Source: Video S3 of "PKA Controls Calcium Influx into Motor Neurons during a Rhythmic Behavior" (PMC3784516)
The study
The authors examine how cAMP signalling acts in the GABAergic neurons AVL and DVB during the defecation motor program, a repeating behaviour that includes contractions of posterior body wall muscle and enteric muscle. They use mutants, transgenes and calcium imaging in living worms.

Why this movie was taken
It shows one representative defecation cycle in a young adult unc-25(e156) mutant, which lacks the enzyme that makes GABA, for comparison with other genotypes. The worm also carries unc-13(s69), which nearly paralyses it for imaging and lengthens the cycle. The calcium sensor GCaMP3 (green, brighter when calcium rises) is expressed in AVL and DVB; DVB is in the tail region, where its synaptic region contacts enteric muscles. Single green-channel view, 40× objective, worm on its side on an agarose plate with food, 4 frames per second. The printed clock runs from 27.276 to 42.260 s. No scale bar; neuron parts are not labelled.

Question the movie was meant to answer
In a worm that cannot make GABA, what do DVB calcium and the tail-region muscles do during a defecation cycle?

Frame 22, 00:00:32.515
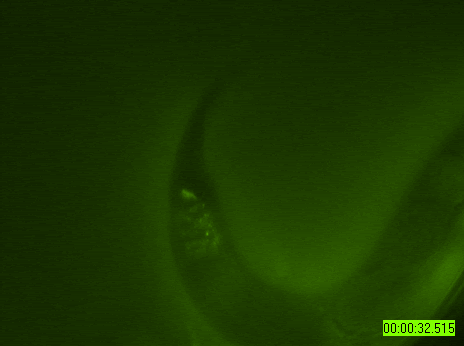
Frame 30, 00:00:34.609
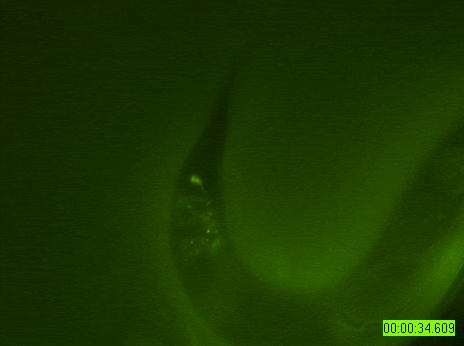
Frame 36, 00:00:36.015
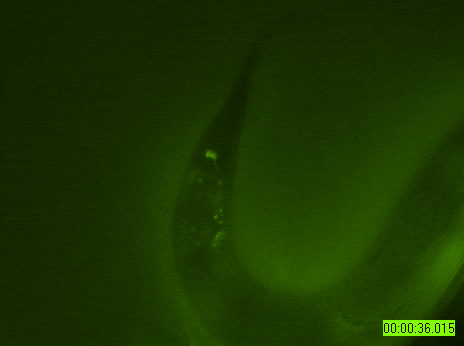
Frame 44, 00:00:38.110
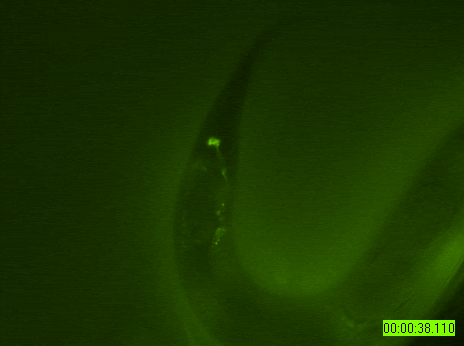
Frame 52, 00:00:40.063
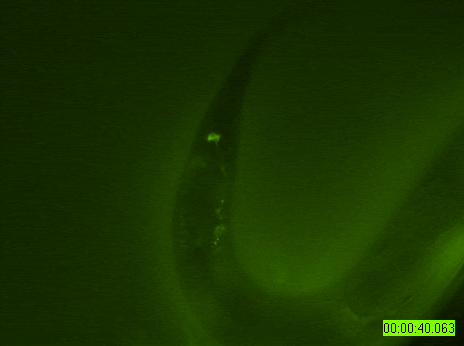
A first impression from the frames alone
The neurite and swelling gain calcium before the probable DVB cell body. Seen: at frame 37 the process is near rest. At frame 38 the process and swelling are clearly lit while the compact spot is little changed. The spot is brightest only around frames 41-42, when the swelling is already fading. Inference: the response may start in the neurite or at the synaptic region and then invade the soma. This fits input arriving at the neurite, such as AVL gap junctions or local peptide receptors. Alternatives are that thin compartments simply fill faster than a soma, or that sensor kinetics differ with volume. The order holds without GABA, so GABA is not needed for it.

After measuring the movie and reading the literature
Tail neuron calcium: fibre first, cell body later
In one worm that cannot make GABA, calcium in the tail motor neuron DVB lit up along the nerve fibre and its synaptic swelling one frame (about a quarter of a second) before the cell body, an order the source paper already describes in words.

What cannot be tested comes first. At 4 frames per second, with no reference colour and no innexin, AVL-ablation or local-rescue movie, nothing here shows where DVB's electrical event begins. What can be tested is the order of the calcium signals.

DVB's cell body lies near the tail tip; its process runs forward to a synaptic swelling on the enteric muscles (Fig 4A). In the unc-25 movie the swelling triples at frame 38 and peaks at 39. The soma is still at baseline at 38, rises from 39 and peaks at 41-42. The half-rise lag is about 0.3 s, little more than one frame. The far half of the soma shows the same delay, gut granules stay flat, and nothing saturates. The observation is right, for one cycle in one worm.

Across five spikes, the soma starts at least a frame later in four (main, S5, S6, S7) and in the same frame in one (wild-type S1), where the swelling is nevertheless further along. The later soma peak is secure only in the main movie: S5 and S6 saturate, S1 reaches a plateau, and in S7 the soma steps up before the swelling peaks, while the tail moves. In spike-free aex-2 (S2) the neurite is flat, but movement alone shifts the soma reading by about 15%, so S1 and S7 are weak evidence.

Mechanism is open. A zero-delay filter of the swelling trace describes the soma best in two of three spikes tested (main and S5), as expected if a large compartment simply fills more slowly. In S6 a 0.3 s delay does better, but no fit is good. Input at the neurite, for instance from AVL through INX-1, is plausible from published work and untested here.

The finding is ordinary. The paper says that in most cases transients 'appeared to initiate in the synaptic region of DVB neurons and often would spread along the axon to the cell body', and that they occur without GABA release. Figures 4-7 and S4, all opened, plot only synaptic-region signals or summaries, so only the numerical lag is new, and five movies do not establish it.

One weak lead: in the S6 ectopic spike the soma jumps in one frame while the swelling is flat, and its unsaturated surround jumps too. It is one spike in five, and sensor non-linearity is not excluded.

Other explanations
1) Thin compartments fill faster after one cell-wide event (about 0.5; compatible with the calcium order above). For: zero-delay filter best in 2 of 3 spikes; soma dF/F about 8 times smaller in the main movie. Against: S6 is not fitted well by any delay or tau tried.
2) Input arriving at the neurite (AVL gap junction or local AEX-2), about 0.35, untested. For: PMC9120479 proposes that AVL spikes reach DVB through INX-1 at the preanal junctions, with AVL soma ahead of DVB soma by 215 ± 176 ms. No innexin mutant, AVL ablation or local rescue is available in these movies.
3) Motion or focus, about 0.03 for the main movie. For: soma reading in spike-free S2 rises from 91 to 106 during relaxation, so soma changes of about 15% can be movement; this weakens S1 (soma about +28%) and S7. Against: flat granules, small movement and a 58-69% soma rise in the main movie.
4) Saturation or display scaling, about 0.02 for the main movie. S5 soma already has about 10 pixels at or above 250 before the spike and more after it; S6 soma saturates from frame 47. Their soma peak times are not used.

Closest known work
PMC3784516 (source; opened passages): same neuron, same order, reported for most transients without numbers. Left over: only the size of the lag in a few published movies.
PMC9120479 (Nat Commun 2022; opened passages): AVL and DVB fire calcium action potentials, AVL ahead of DVB by 215 ± 176 ms; proposed route through INX-1 at the preanal junctions. It compares the somata of two cells; the passages read give no DVB neurite-to-soma lag. It cites Choi et al. on INX-1 coupling, which searches did not return and I did not open.
PMC6664352 (not opened; search abstract only): a general caution that the electrical event is hard to infer from calcium in one compartment.

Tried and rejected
Automatic tracking failed in S1 from frame 45 and in S7 from about frame 39; both re-measured from hand-seeded positions, S7 again with four soma radii: the soma step at frame 36 is present at all four. First filter fit crashed, rerun. Conduction delay rejected for main and S5, not for S6. Soma contamination by the process, focus, movement and saturation rejected for the main movie. A clock gap rejected for the S6 jump. Dropped from the first draft: that all 4 other movies show a clear neurite lead. Could not be run: faster imaging, red reference, innexin or AVL tests, other worms of the same genotype.

